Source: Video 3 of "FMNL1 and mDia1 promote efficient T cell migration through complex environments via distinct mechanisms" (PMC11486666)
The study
The authors compare two formins, proteins that build actin filaments, called FMNL1 and mDia1, in mouse T cells. They use T cells from knockout (KO) mice lacking one or the other and follow migration in lymph nodes, on flat surfaces and in 3D collagen gels.

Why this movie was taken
It is the flat-surface (2D) test. T cells from wild-type (WT), FMNL1 KO and mDia1 KO mice were activated in culture, each labelled with a different cell dye, mixed, and placed on one glass slide coated with ICAM-1, an adhesion molecule used to model a blood vessel lining. Imaging began after about 1 h. Single panel, time-lapse confocal microscopy. Green: WT; cyan: FMNL1 KO; red: mDia1 KO. The colours mark genotype only, not a protein. Lines are computer tracks showing each cell's path over the previous 10 min. The printed clock runs from 0:00 to 14:52 (min:s), 31 frames, about 30 s apart. Scale bar 50 µm.

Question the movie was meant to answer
How do T cells of the three genotypes move on an adhesive flat surface, and do they differ?

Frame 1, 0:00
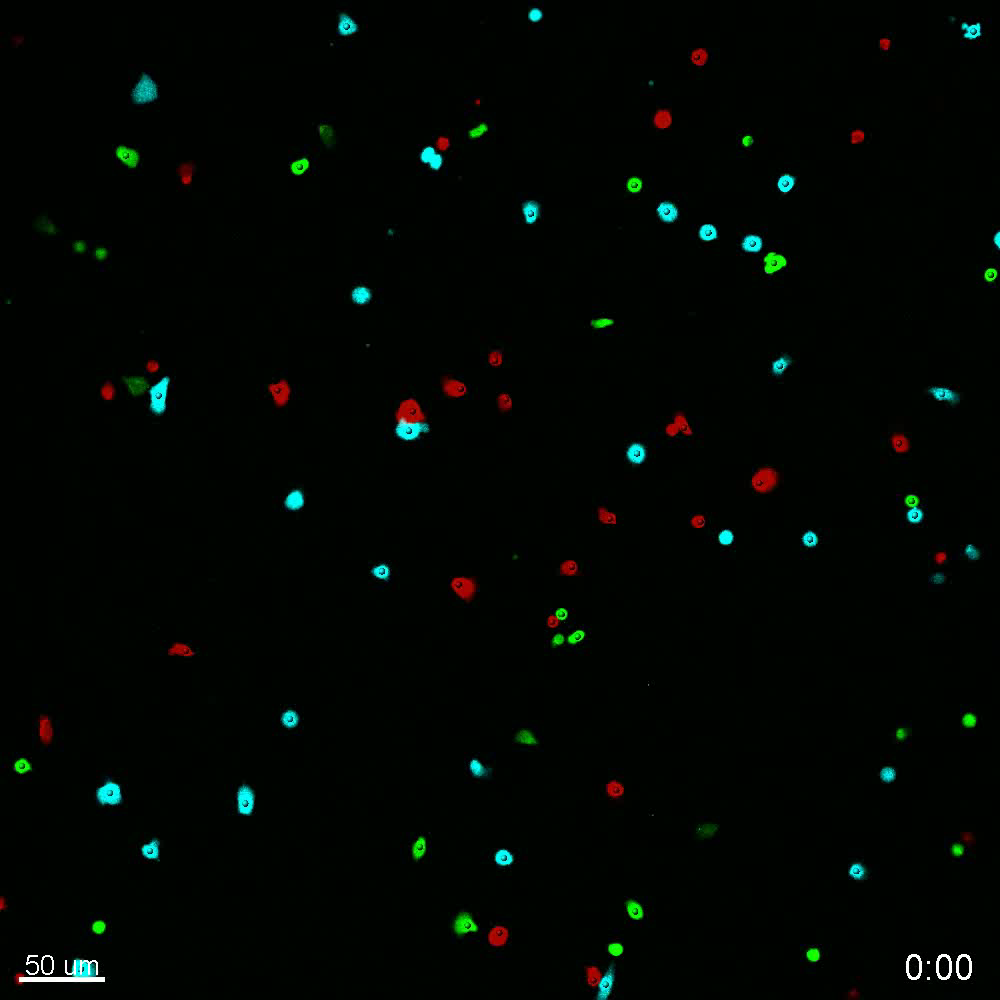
These activated mouse T cells sit on ICAM-1, which their integrin LFA-1 grips much as it would on a vessel wall. In T cells generally, branched actin built by Arp2/3 pushes a flat leading edge forward, LFA-1 couples the actin flow to the substrate, and myosin II contraction pulls in the trailing uropod. Formins add long, unbranched filaments. mDia1 acts downstream of RhoA, while FMNL1 is tied to Cdc42 and Rac and, in other work, helps push the nucleus through tight gaps. Wild-type, FMNL1 KO and mDia1 KO cells share one slide, so the test is whether either formin is needed when adhesion supplies traction and nothing confines the cell.

At the start, all three genotypes are scattered, mostly as single cells, and each includes both compact round cells and cells with a front-rear axis. Several FMNL1 KO cells are stretched or have a broad, faint edge, probably a thin lamella; some mDia1 KO cells are wedge-shaped, and some wild-type cells are elongated. Losing either formin therefore does not abolish shape polarity here. The round cells may be weakly attached, resting or unhealthy. No path has yet accumulated, so shape alone cannot say who is migrating or how fast.

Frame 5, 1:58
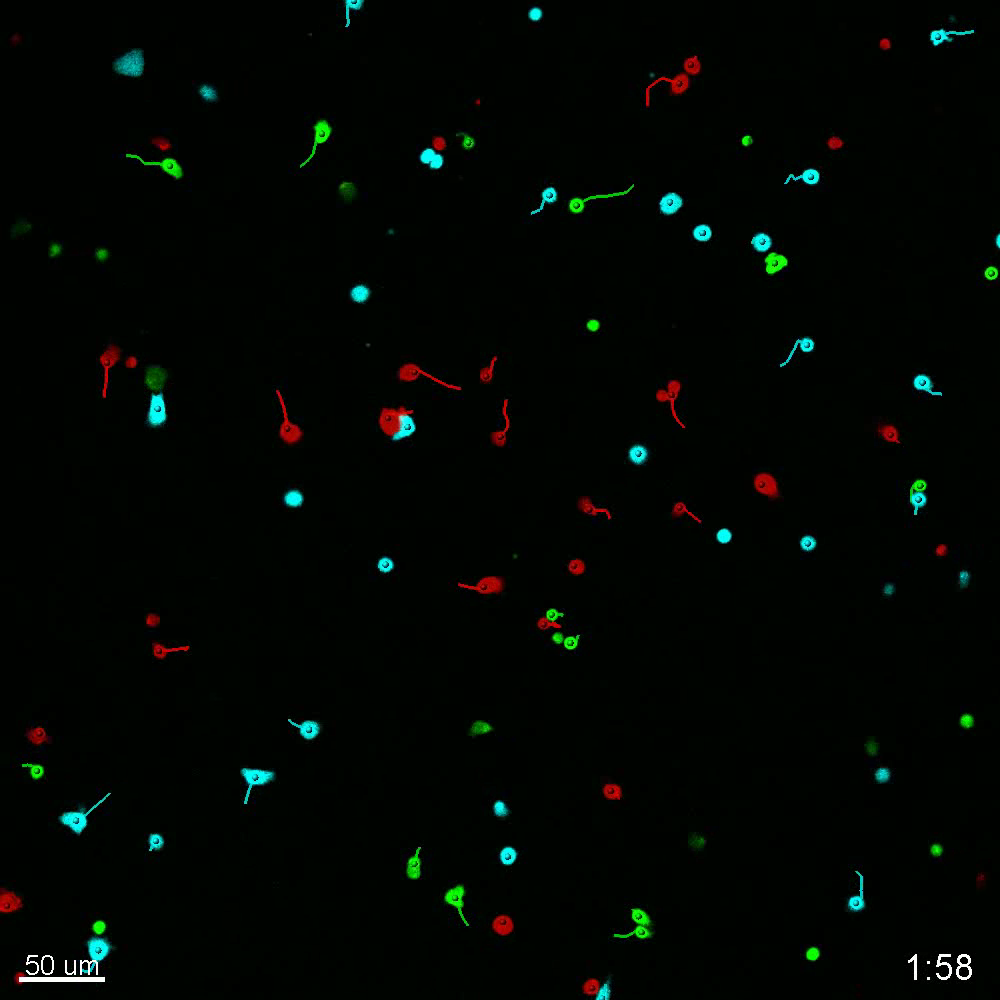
Cells of all three genotypes are now crawling, so neither formin alone is needed to start or sustain movement on ICAM-1 over these two minutes. By the scale bar, the longest paths are about 42 µm for an mDia1 KO cell that turns sharply as it goes, 37 µm for a wild-type cell and 28 µm for an FMNL1 KO cell, roughly 14 to 21 µm/min. A few leading cells cannot rank the genotypes. Paths point in all directions while resting cells hold their places, which fits self-driven crawling rather than drift.

One FMNL1 KO cell spreads into a broad fan across its direction of travel, so it still builds a wide leading edge, probably with Arp2/3-branched actin. Several mDia1 KO cells keep fairly straight courses, so their front-rear axis persists.

Each genotype also has cells that stay put, which probably reflects variable adhesion or activation. The fastest tracked wild-type cell began round, so compact shape does not by itself mean inactive. A faint wild-type cell that the computer did not track covers nearly as much ground.

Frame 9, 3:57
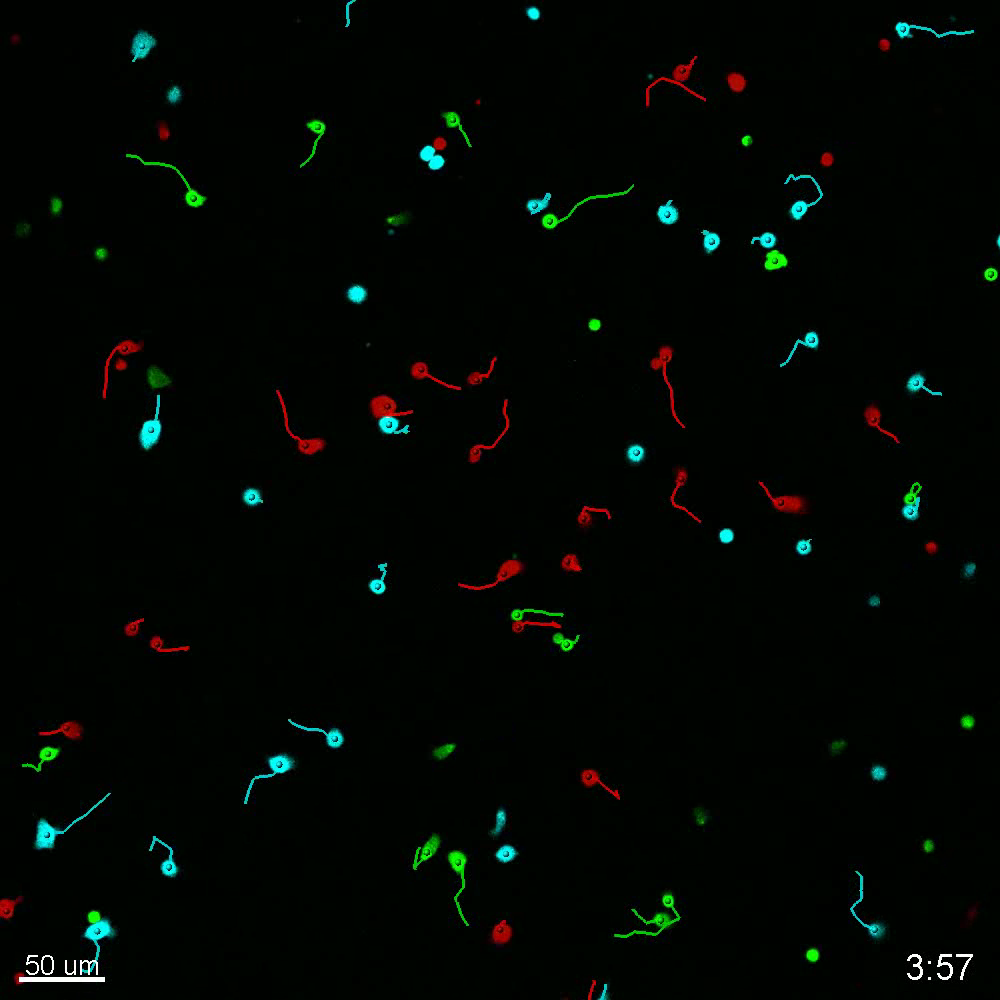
T cells of all three genotypes keep crawling, but intermittently: they alternate runs, turns and pauses. The tracked wild-type leader falls to about 9 µm/min, so my earlier speeds caught its fast phase, while a faint, untracked wild-type cell covers about 34 µm without pausing. One FMNL1 KO cell curls through a U-turn, covering nearly 50 µm since the start for under 20 µm of net displacement. The FMNL1 KO fan collapses to a compact body within 30 s as the cell veers, probably because protrusion refocused on one side.

A resting round FMNL1 KO cell becomes teardrop-shaped, steps about 10 µm, then stops, showing that it can re-polarise. Another stays round yet shifts about 17 µm in 30 s, which could be brief detachment rather than crawling.

The mDia1 KO leader continues at nearly 20 µm/min after its computer track ends, so a finished track need not mean a stopped cell. One wild-type and one mDia1 KO cell travel side by side, possibly attached, so their motion may not be independent. No genotype clearly stands apart.

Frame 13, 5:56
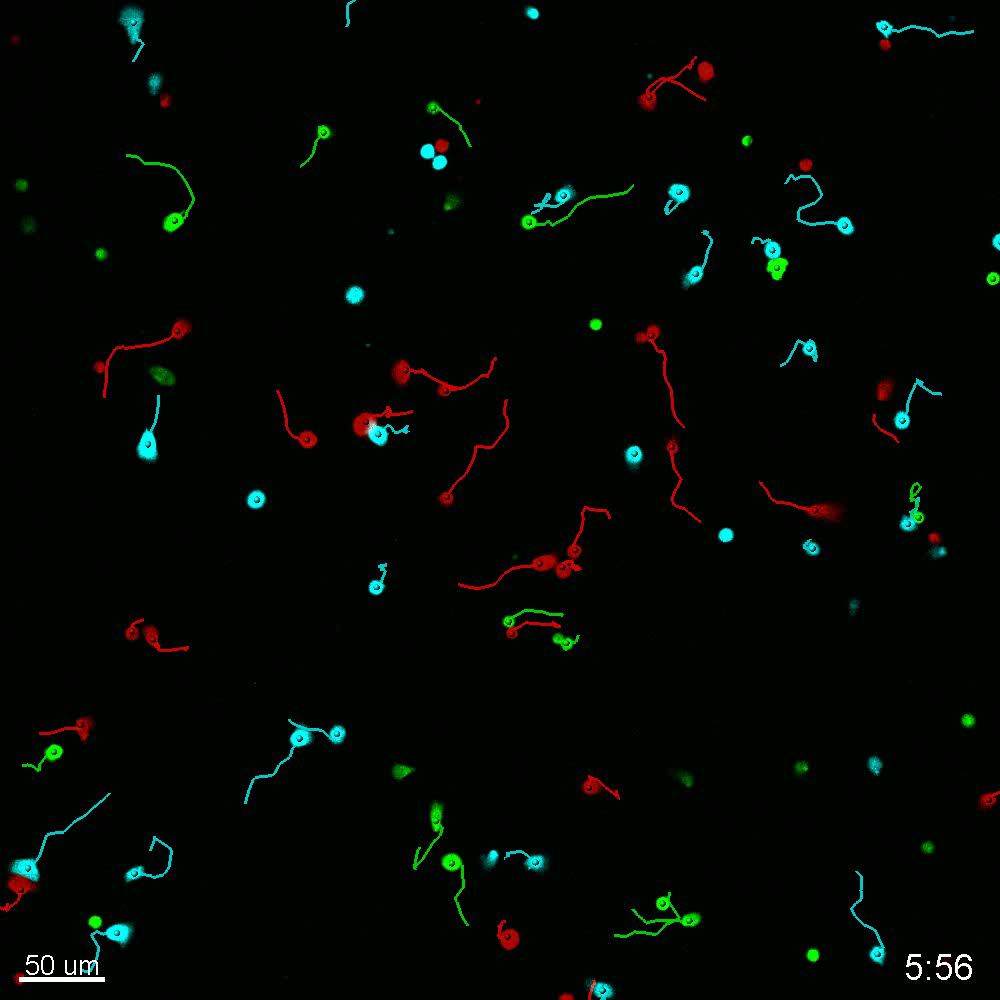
T cells of all three genotypes keep switching between running and pausing. The fastest tracked mDia1 KO cells net about 30 to 33 µm in these two minutes, the twice-turning FMNL1 KO cell nearly 30 µm, and the tracked wild-type cells at most about 20 µm. Two faint, untracked wild-type cells cover about 27 and 34 µm, and the untracked mDia1 KO cell still loops at about 20 µm/min, so this is no ranking.

An FMNL1 KO cell with almost no earlier path elongates within 30 s, then crawls about 20 µm. Conversely, an elongated mDia1 KO cell rounds up and stops, as does a wild-type cell. Polarity is thus gained and lost in place, probably as protrusion and LFA-1 adhesion strengthen or fail; neither switch is peculiar to a knockout.

Another FMNL1 KO cell advances a broad front with a narrow rear, so a wide lamella can accompany forward movement. A resting two-lobed FMNL1 KO body is narrowing at its waist as the equal lobes part from about 7 to 9 µm between centres, which looks like late cell division. The wild-type and mDia1 KO partners slow together, strengthening the case for attachment. A lobed wild-type cell barely travels, showing that irregular shape alone does not mean migration.

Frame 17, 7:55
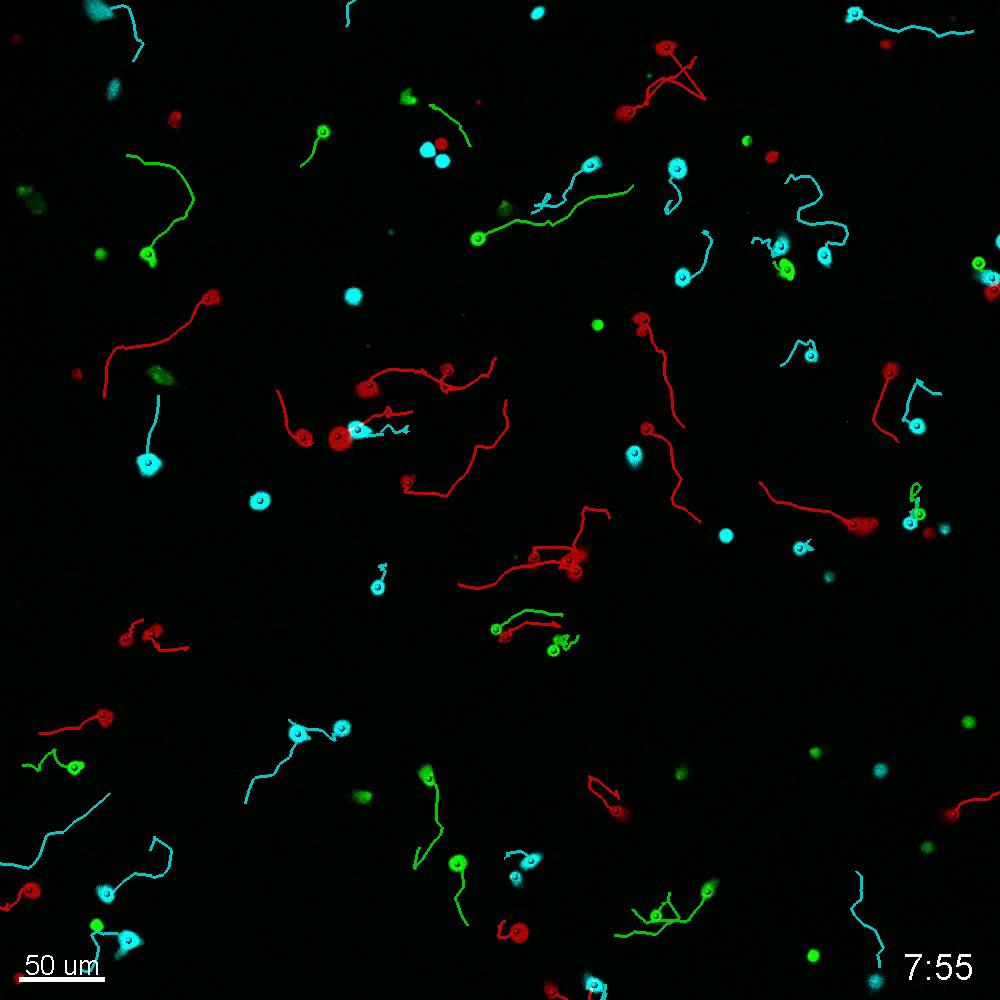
T cells of all three genotypes keep crawling. One tracked wild-type cell now nets about 31 µm in two minutes, against roughly 25 µm for the fastest tracked FMNL1 KO and mDia1 KO cells, so the apparent wild-type lag of the last interval was a sampling effect. The looping mDia1 KO cell is again the fastest along its path: it covers about 46 µm but doubles back, so only 27 µm is net.

An FMNL1 KO cell that had meandered locally stretches out and runs about 25 µm, while another turns sharply again yet keeps going; loss of FMNL1 prevents neither persistence nor steering. The broad-fronted, tapered FMNL1 KO cell slows and rounds up. An mDia1 KO cell turns nearly at right angles and continues, and another leaves a cluster of its own genotype, so contact need not trap these cells.

The two FMNL1 KO lobes are now separate round cells joined by a thin strand, as expected for daughters linked by a late bridge.

Contact can also persist: an mDia1 KO cell and an FMNL1 KO cell move together, the latter following and repeatedly changing shape against its partner, probably through cell-cell adhesion. The wild-type and mDia1 KO pair stays together, creeping slowly.

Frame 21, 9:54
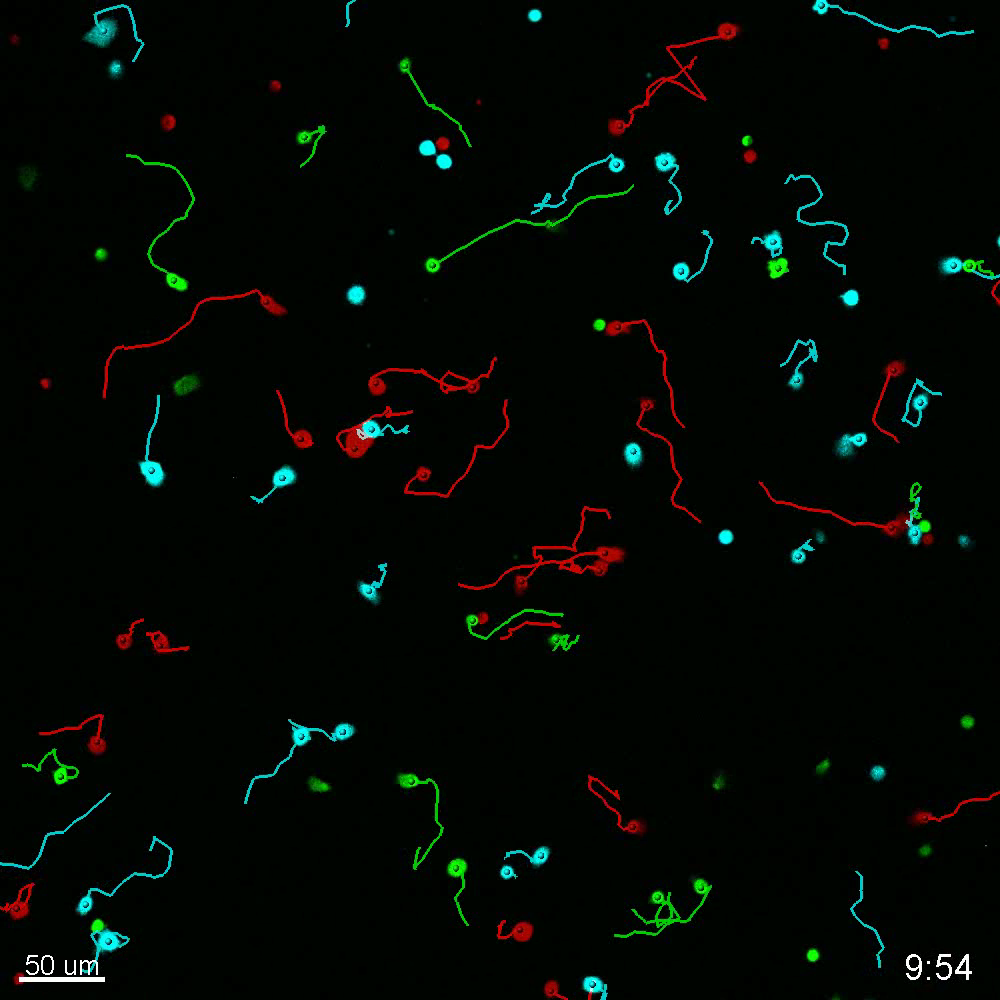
T cells of all three genotypes keep crawling with frequent redirection. The mDia1 KO cell that had been looping comes off a sharp turn and runs about 38 µm in two minutes, so it has kept near 20 µm/min since the start and has only now straightened. Another mDia1 KO cell covers 34 µm then turns and elongates. The wild-type leader sustains about 31 µm again, so its front-rear axis lasts at least four minutes. Clearly polarised FMNL1 KO cells manage about 20 µm; one with a rounder body travels nearly 30 µm, but half of that comes as a last 30-s jump that could include slipping. Slow and fast cells overlap, so this is not yet a ranking.

A resting FMNL1 KO cell stretches out and sets off, again polarising without FMNL1. Two touching round FMNL1 KO cells appear abruptly together, probably settling from above; the larger then becomes dim and diffuse, probably as it spreads.

Contacts remain fluid: the mDia1 KO and FMNL1 KO pair reverses, so leader and follower are not fixed. Elsewhere an FMNL1 KO cell slips past a round wild-type neighbour, which had hardly moved and now trails at its rear, so it may be towed rather than crawling.

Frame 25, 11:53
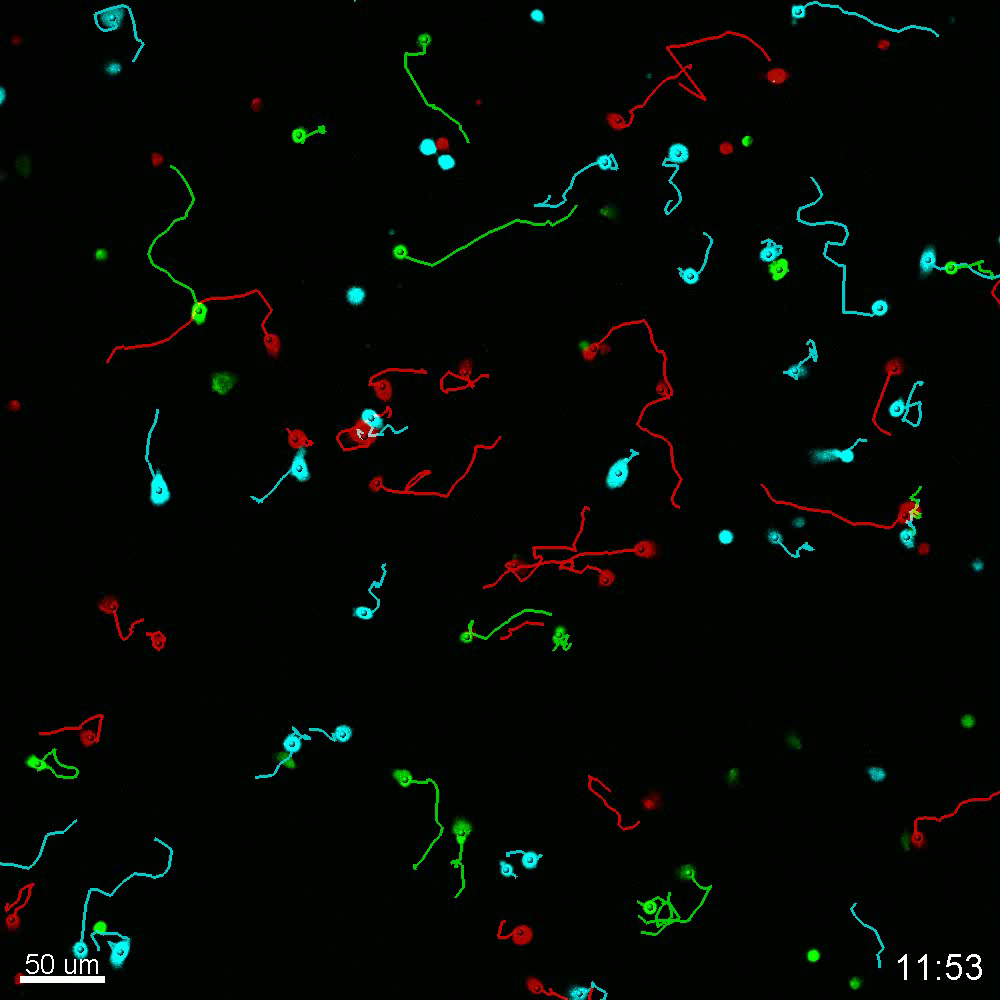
T cells of all three genotypes keep crawling, with the lead again held by an mDia1 KO cell: the one that ran 38 µm now arcs on for another 39 µm. Its fairly straight phase thus lasts about four minutes, within a fast state held since the start, so losing mDia1 does not cap either here. The best FMNL1 KO cell nets about 27 µm and the best wild-type cells about 23 µm; the former wild-type leader slows to about 20 µm and veers by roughly 50 degrees. Whole-population averages would still be needed to rank them.

Steering also persists: an FMNL1 KO cell turns at a right angle, and an mDia1 KO cell reverses, then nets about 27 µm. A resting FMNL1 KO cell elongates and sets off. The two FMNL1 KO cells that landed together advance as a unit, the spread, diffuse one ahead and the compact one at its rear, which fits one cell towing the other.

One mDia1 KO runner slows on joining a mixed-genotype cluster, probably through adhesion. Another travels about 20 µm against a round wild-type cell that had been still for over nine minutes and now shifts several micrometres per 30 s, so it is probably being pushed rather than crawling.

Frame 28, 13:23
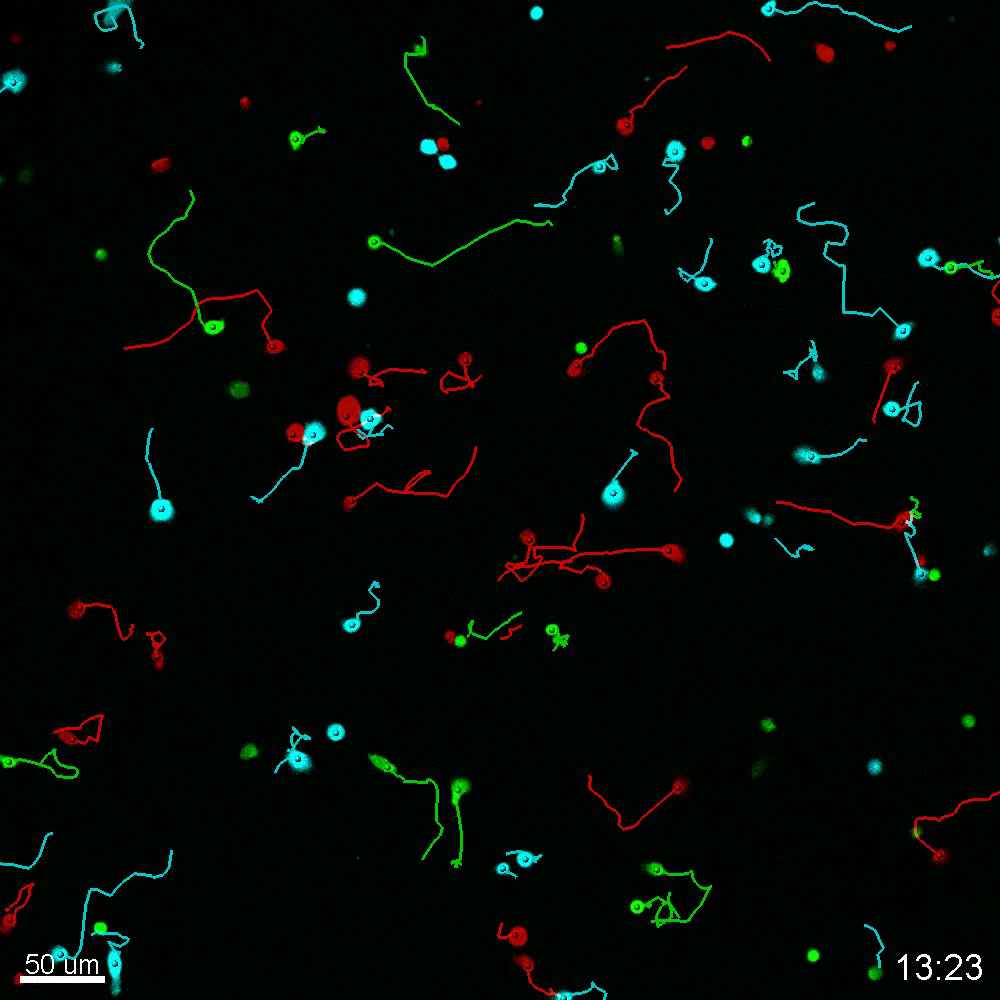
T cells of all three genotypes keep crawling, and the leading mDia1 KO cell still holds its pace: it moves about 31 µm in these 90 s, roughly 20 µm/min, even though its computer track has ended. Its fast state has therefore lasted over thirteen minutes without mDia1. The best wild-type cell nets about 24 µm and the best FMNL1 KO cells 21 to 23 µm, well within one another's range.

The coupled FMNL1 KO cells draw closer, the compact one pressing into the rear of the spread one, but both outlines can still be made out. They probably remain two attached cells, the front one supplying the traction.

Two teardrop-shaped FMNL1 KO cells round up after only about 12 µm, while a wild-type cell stretches into a spindle. One FMNL1 KO cell leaves the mixed cluster with a round wild-type cell and a small mDia1 KO cell still attached, so it probably drags both; the wild-type cell pushed earlier stops once its mDia1 KO neighbour has moved past. Another FMNL1 KO cell slides alongside an mDia1 KO cell without letting go, so contact slows some cells but does not hold all of them.

